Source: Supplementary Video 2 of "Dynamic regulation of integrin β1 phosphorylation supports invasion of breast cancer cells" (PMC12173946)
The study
The authors built a FRET reporter, Illusia, for phosphorylation of the integrin β1 tail and use it to study kinases and phosphatases in breast cancer cells. The reporter is a membrane-tethered, freely diffusing integrin-tail-like substrate, so it reads the local kinase/phosphatase balance rather than the integrin itself. By design, phosphorylation lowers FRET.

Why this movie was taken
To follow the reporter live in 3D. Human MDA-MB-231 breast cancer cells stably expressing Illusia are embedded in collagen I with non-fluorescent fibroblasts (not visible). Three panels, left to right, the second and third appearing later: DMSO (control), saracatenib (1 µM, Src/Abl-family kinase inhibitor) and SHP099 (100 nM, inhibitor of the tyrosine phosphatase Shp2), drugs given overnight. Confocal imaging; colour shows sensitised-emission FRET from 1 (blue, low) to 10 (red, high). The grey/black signal is not explained. Small cartoons depict the reporter. The printed clock runs from 0 to 38 min in the frames seen; whether it applies to all panels is unsure. Scale bar 10 µm.

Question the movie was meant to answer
How do the reporter signal and the cell's shape behave over time in 3D, in control and in drug-treated cells?

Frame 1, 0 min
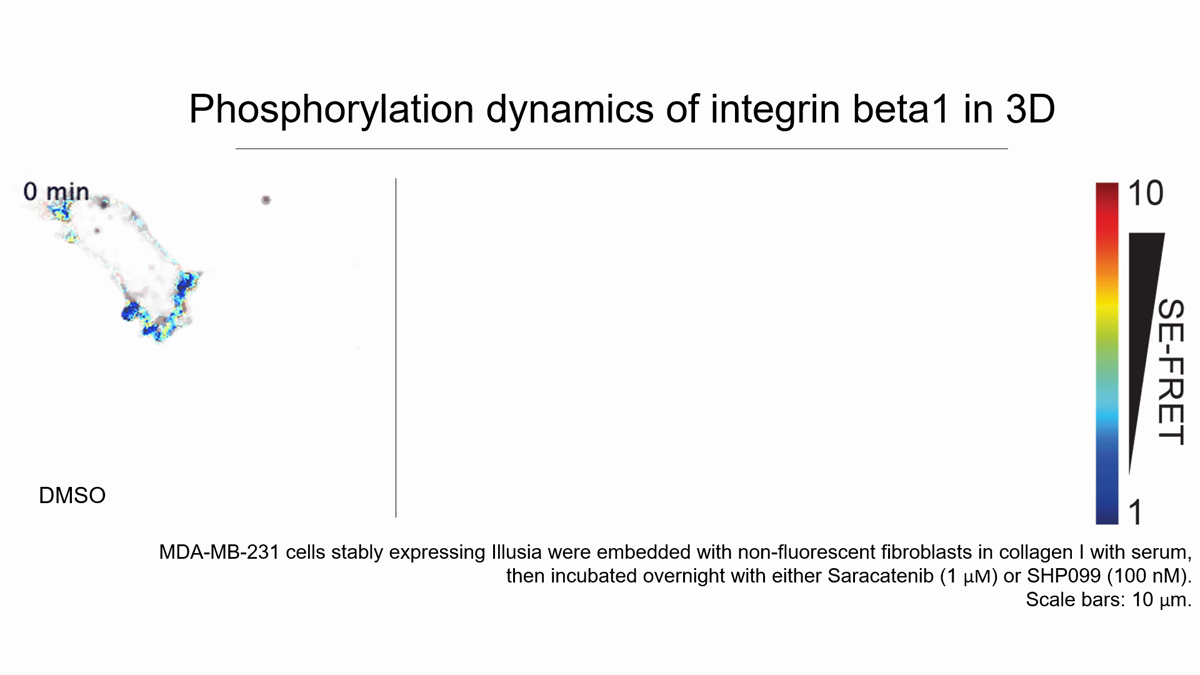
The β1 integrin tail links collagen-bound receptors to the cytoskeleton, and its tyrosines are control points: in other work, Src-family kinases phosphorylate the NPxY motifs, which weakens talin binding and favours other adaptors, while phosphatases reverse this. Illusia offers a similar tail as a freely diffusing, membrane-tethered substrate, so low FRET marks membrane where kinase activity outweighs phosphatase activity, not phosphorylation of the integrin itself. The experiment compares this balance in an untreated cell with cells whose Src/Abl kinases or Shp2 have been inhibited overnight. If these enzymes act on the reporter, saracatenib should raise FRET; blocking Shp2 should lower it if Shp2 directly opposes the kinases, though Shp2 can also promote Src activity.

Only the DMSO cell is present so far. It is elongated in the collagen, and the reporter outlines its edge around a nearly empty interior, as expected for a membrane probe. The balance is already uneven: the lobed protrusions at one end hold the largest low-FRET patches, mixed with small spots of higher FRET, and a smaller patch sits at the opposite end. The flanks carry only sparse, weak signal, so their state is less certain. Kinase activity is probably concentrated where the cell probes the matrix, but one frame cannot show which end leads.

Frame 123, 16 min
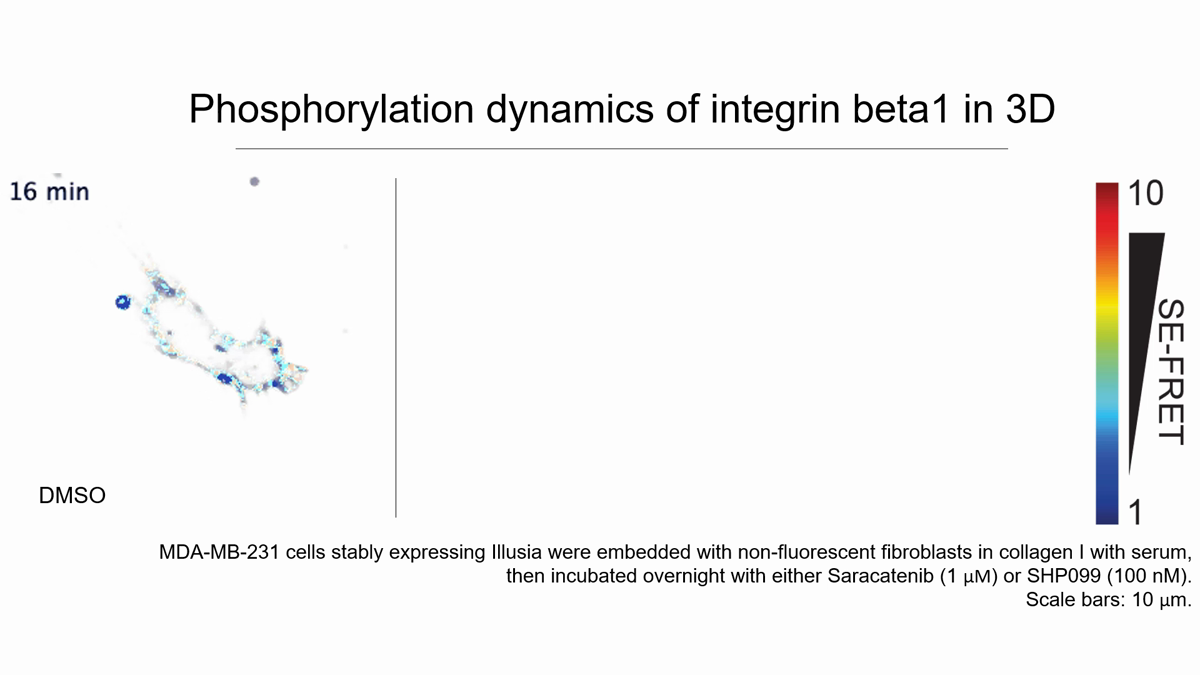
The control cell is migrating through the collagen, and this settles which end leads: the lobed, low-FRET end advances, swings sideways after about 6 min, and the rear follows, trailing thin membrane strands that are probably retraction fibres. By 16 min the whole cell has moved most of its own length and narrows behind the front, perhaps squeezing between fibres.

Low-FRET membrane recurs at successive advancing edges and is densest at the tip at 12 min, so kinase-dominant membrane tends to accompany protrusion. That fits a balance set locally, with Src-type kinases helping adhesions turn over there, though adhesions are not visible. By 16 min the front is patchier and weaker, so this state is not fixed; a smaller patch persists at the rear.

One correction: the roundest low-FRET "lobe" stays put as the cell passes and ends up separate, probably shed membrane or an adjacent particle, so its signal should not count as front activity.

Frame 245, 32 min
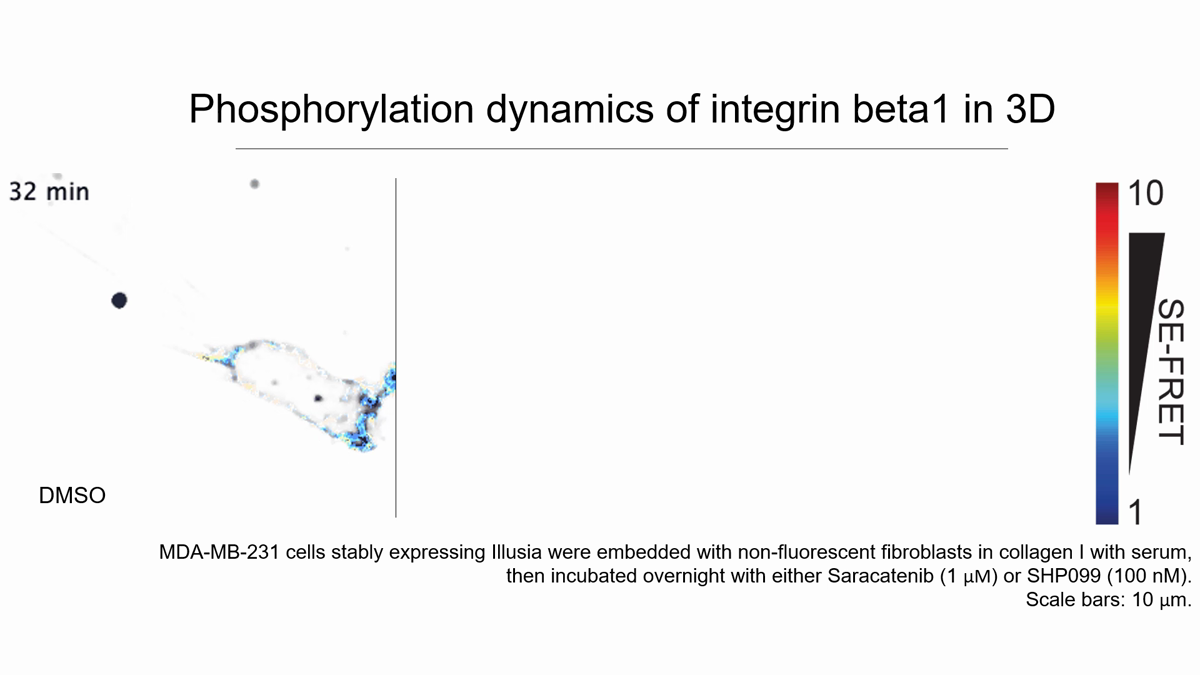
The control cell keeps migrating in the same direction, and its kinase-dominant membrane travels with the front. The weakening at 16 min was only a lull: by 20 min the front is blunt and densely low-FRET, and a low-FRET cap persists as the cell advances. By 32 min the front has spread into two arms, one reaching the edge of the field. Because the reporter diffuses freely, a zone this stable probably needs continual local phosphorylation, with phosphatases resetting the tails elsewhere.

Not every protrusion is low-FRET. A streak at the tip at 18 min and a thin spike at 28 min read higher, with low-FRET membrane behind the spike. New extensions may start phosphatase-dominant, though thin structures give noisier FRET.

The rear pulls in and narrows to a tail, still trailing strands. Low FRET persists where the tail meets the body, perhaps where adhesions are being released, while the tail's tip reads higher. Kinase dominance therefore marks both remodelling ends, most strongly the front.

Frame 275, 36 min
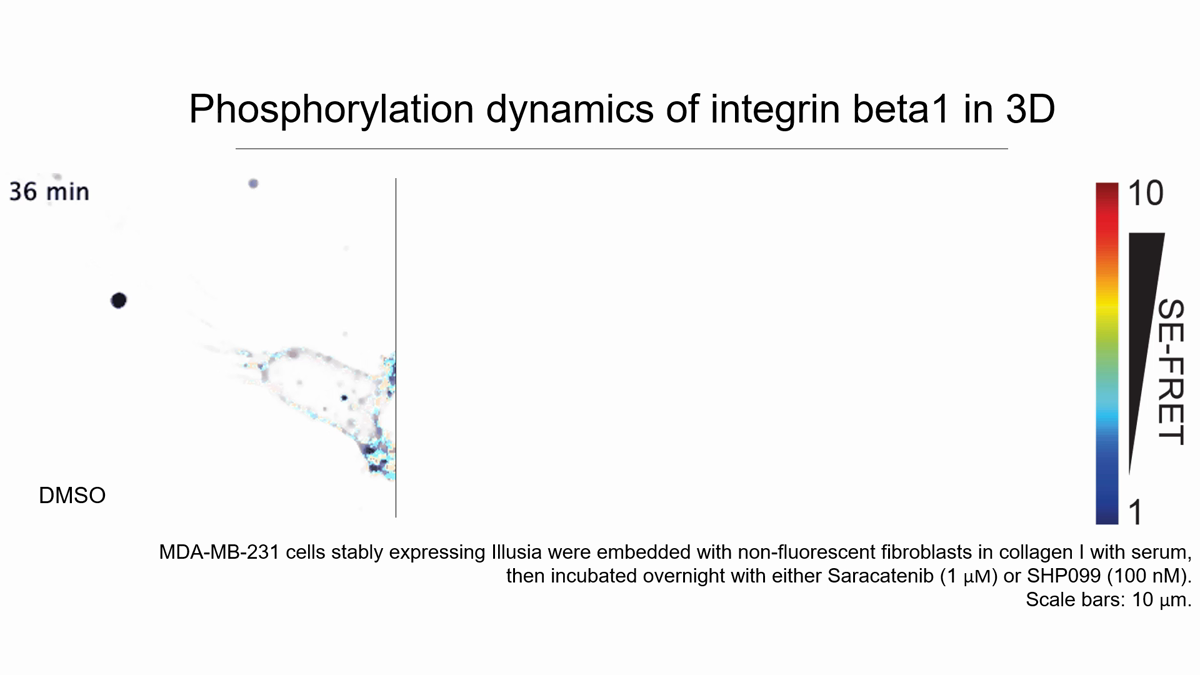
The control cell keeps advancing while its reporter balance becomes more mixed at both ends. The body moves steadily forward and both front arms now run out of the field, so the true leading tips can no longer be judged. In the part still visible, the dense low-FRET cap breaks up by 34 min into intermediate and higher-FRET spots, leaving low-FRET patches mainly in one arm. Phosphatases may be catching up with kinases here as this membrane stops being the leading edge. The still debris also changes tone, however, so some of the paling may come from display or signal processing.

At the rear, the tapered tail gives way to a blunter end with several short strands, consistent with old attachments letting go one by one. Low FRET there weakens as the tail shortens, as expected if kinase activity accompanies release and then subsides. The front zone is less stable than I suggested at 32 min: it rises and falls within minutes.

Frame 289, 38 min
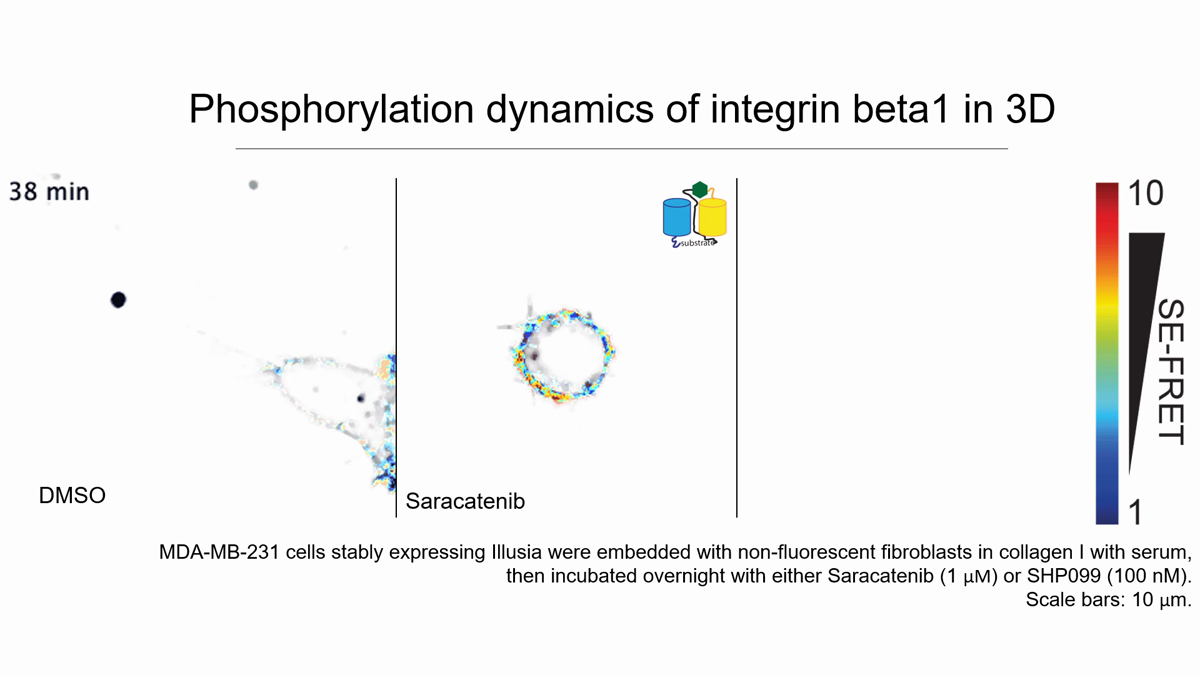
The saracatenib-treated cell now enters the comparison, and its reporter balance is shifted toward phosphatases over part of its membrane. High FRET clusters along one side of the cortex at levels rare in the control, as expected if Src/Abl-family kinases normally phosphorylate the reporter. Low-FRET patches remain around the rim, perhaps from residual or other kinase activity. Some high values lie just outside low ones, so slight channel misalignment may exaggerate the contrast.

This cell is round, with only a few thin spikes and no broad front. Blocking Src/Abl signalling could limit adhesion turnover and spreading, but one cell at one moment cannot show whether the drug caused the rounding, or whether the cell moves. The spikes carry no FRET readout.

The control cell's rear has retracted further to a point. Low FRET is again distinct in one front arm, beside a higher-FRET patch in the other, so the earlier paling was probably partly display.

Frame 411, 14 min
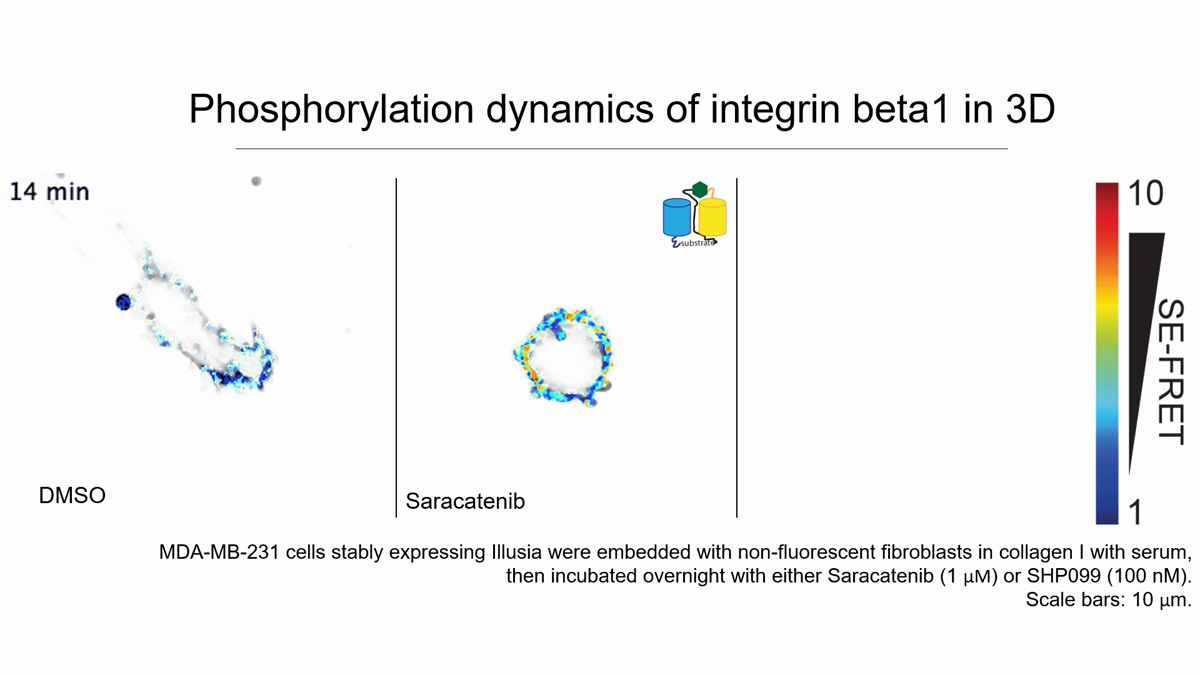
The saracatenib-treated cell stays in place and forms no lasting front, so the drug-treated membrane remodels without producing travel. Its centre wanders by no more than about 1 µm; it remains nearly round while thin spikes come and go, and by the latest frame a few short, blunt bumps deform its rim. The control sequence has restarted, so its advance over 14 min is a replay, not a second cell; if the clock applies to both panels, the contrast in motility is strong. Src/Abl inhibition may keep adhesions from turning over and polarity from forming, but a single cell could be round for other reasons.

Its reporter balance has no fixed orientation either. The high-FRET cluster on one side breaks up within a few minutes, and high spots then recur at different places, notably along the opposite flank at 12 min. Mixed as it is, the balance remains shifted toward phosphatases: roughly a fifth to a third of the readable membrane lies in the upper part of the scale, against less than a tenth in the control over the same clock times, and low values are about half to two-thirds as common as in the control. Kinase activity therefore seems incompletely suppressed, and what remains is scattered rather than gathered into a front.

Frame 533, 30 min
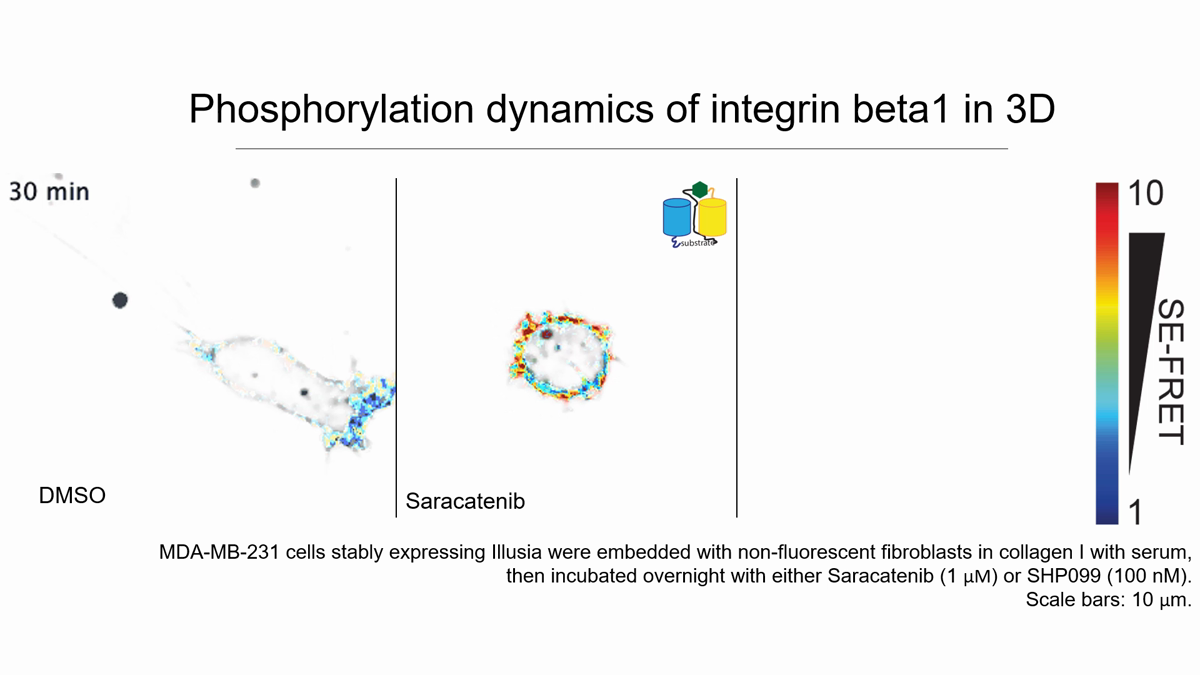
The saracatenib-treated cell swings further toward phosphatase dominance around its cortex, still without travelling. Its rim is richest in low FRET at 16 min and still mixed at 18 min. By 20 min very high FRET appears on one shoulder and forms a band there at 22 min. The rise is not steady: it eases at 24 and again at 28 min, then high FRET covers several sides at 30 min, about half of the readable membrane, with low values reduced to about a tenth. With Src/Abl kinases inhibited, phosphatases can probably keep more reporter tails unphosphorylated, but the balance still fluctuates within minutes. The drug was added overnight, so this rise is not its onset; a change of focal plane could contribute, since more interior signal appears at the same time.

Blunt bumps at 18 min give way to spikes that extend and shorten, so the membrane remains active but builds no lasting front. Interior spots, some high-FRET, may be reporter on internalised membrane. The replayed control cell, by contrast, advances with its low-FRET front.

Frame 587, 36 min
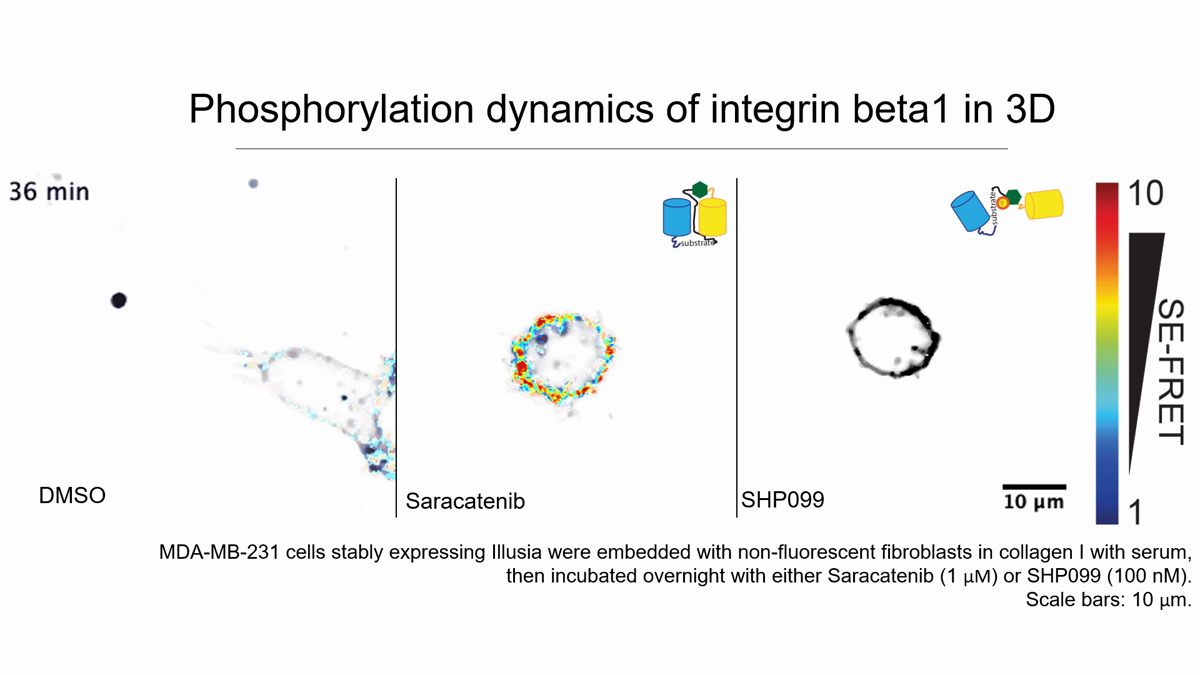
The SHP099-treated cell now joins: it is round and nearly smooth, with only small bumps and no front. Its rim gives strong but unexplained grey/black signal and no FRET readout on the scale. If that signal is reporter, the membrane carries plenty of it with FRET too low to display, as expected if Shp2 normally helps keep the tails unphosphorylated. The open, phosphorylated reporter in the cartoon gives the authors' reading, but missing FRET display could also be a processing effect. One frame cannot show movement. If this state holds, both inhibited cells are round despite opposite reporter balances, so roundness alone would not report kinase dominance.

The saracatenib-treated cell keeps high FRET on several sides, dipping around 32 min and then recovering, so its phosphatase-leaning state persists but fluctuates. Its spikes mostly shorten by 36 min without displacing the cell. Interior spots switch from high to low FRET, making them an unreliable guide to internalised reporter. The replayed control adds nothing new.

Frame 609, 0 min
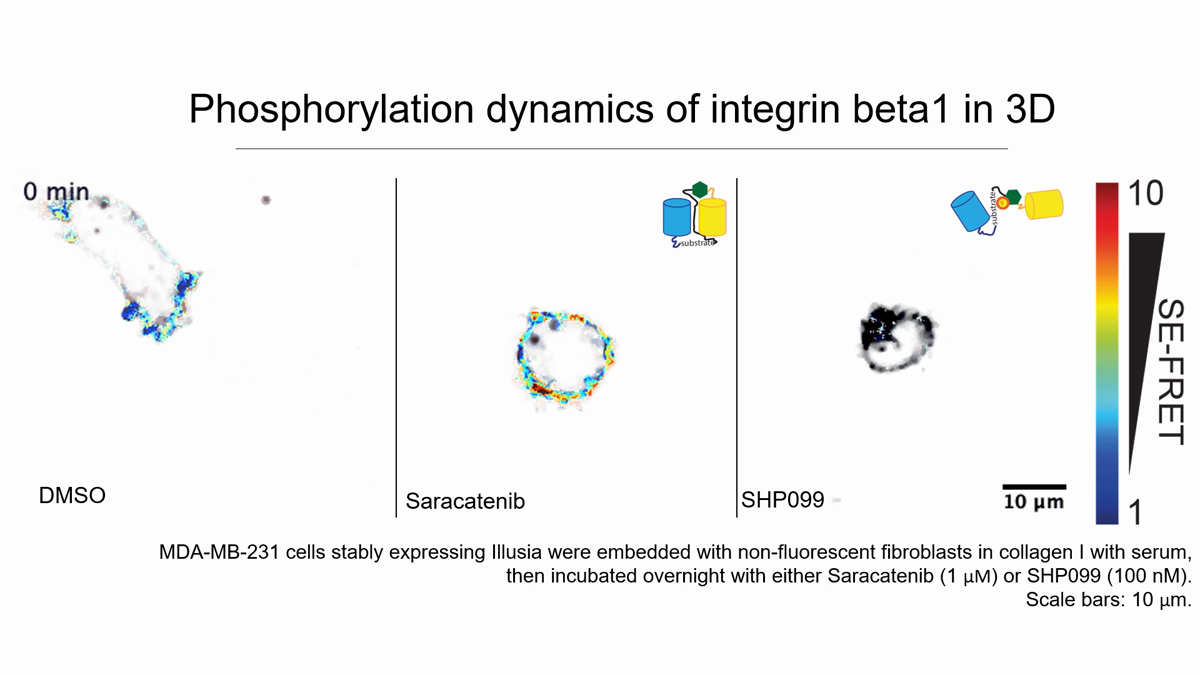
The SHP099-treated cell reorganises its membrane strongly on one side, so its smooth rim was only momentary. By 38 min signal thickens along that side, a short spike projects opposite and round interior spots appear. At the next step a dense, ragged mass fills that side, while the cell's sectioned area falls by about a quarter without its centre moving. This could be cortical contraction with ruffled or internalised membrane, or a focal plane grazing the cortex. The printed clock restarts here with the control, but both treated cells simply carry on, so the clock probably does not govern their panels and the true interval between these steps is uncertain.

The mass now contains a few FRET values, mostly at the bottom of the scale and a few nearer its middle. This gives modest support to the grey/black signal being reporter that is mostly phosphorylated, as expected if Shp2 normally opposes the kinases, but the specks are too sparse to settle it.

The saracatenib-treated cell extends a forked spike near a high-FRET patch at 38 min, while its opposite flank is largely low-FRET. At the next step its rim is mixed, so both kinase and phosphatase activity remain evident. The control cell merely restarts.

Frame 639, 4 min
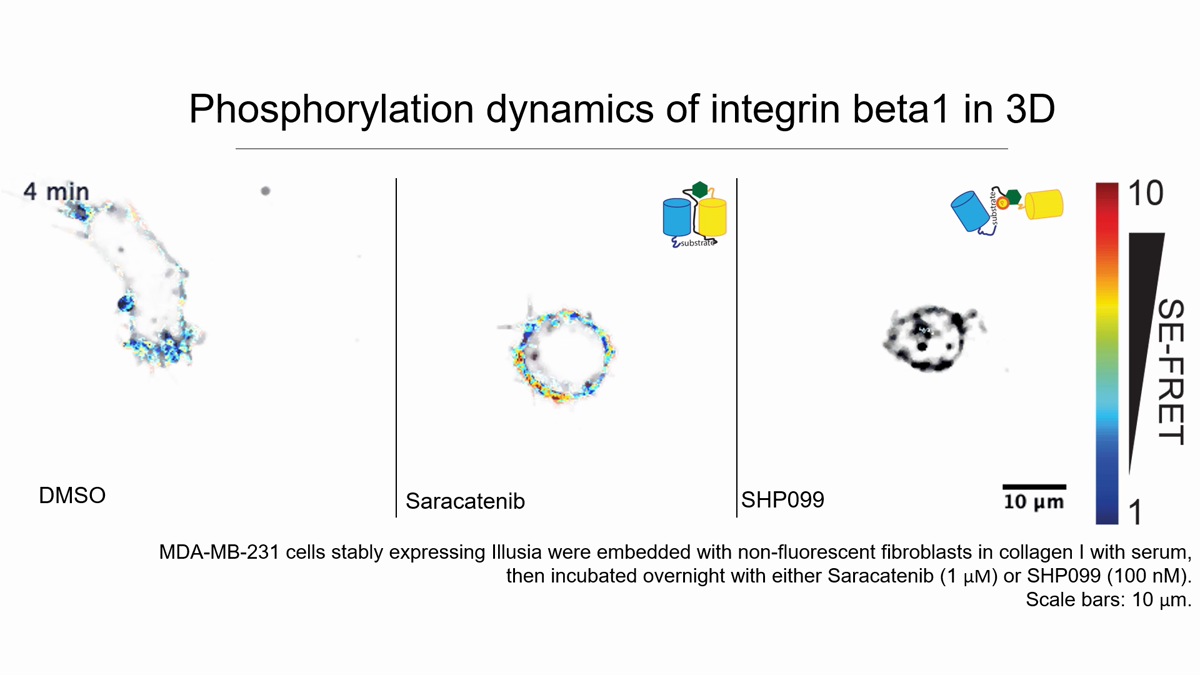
The SHP099-treated cell now travels or is carried, shifting about 4–5 µm over two displayed steps (4 min if the control's clock applied) and changing from round to slightly drawn out. Both edges and the round interior spots shift together, so this is more than reshaping, although stage drift cannot be excluded without a fixed landmark. The dense mass lies on the side being left behind and shrinks as the rest of the cell moves away; by 4 min a short, knobbly protrusion extends from the opposite side. The mass was therefore not a stable front, and may have been folded membrane being redistributed. The accompanying spots are probably membrane compartments inside the cell.

Most of this cell still lacks a FRET readout, with only a few low-range values in the shrinking mass. Its protrusion carries none, so its kinase/phosphatase balance is unknown.

The saracatenib-treated cell's high FRET dips at 2 min to one of its lowest levels. At 4 min its panel loops back to the frame with which it first appeared, with high FRET on one flank, so that return is a replay rather than a recovery. The control cell is replaying its advance.

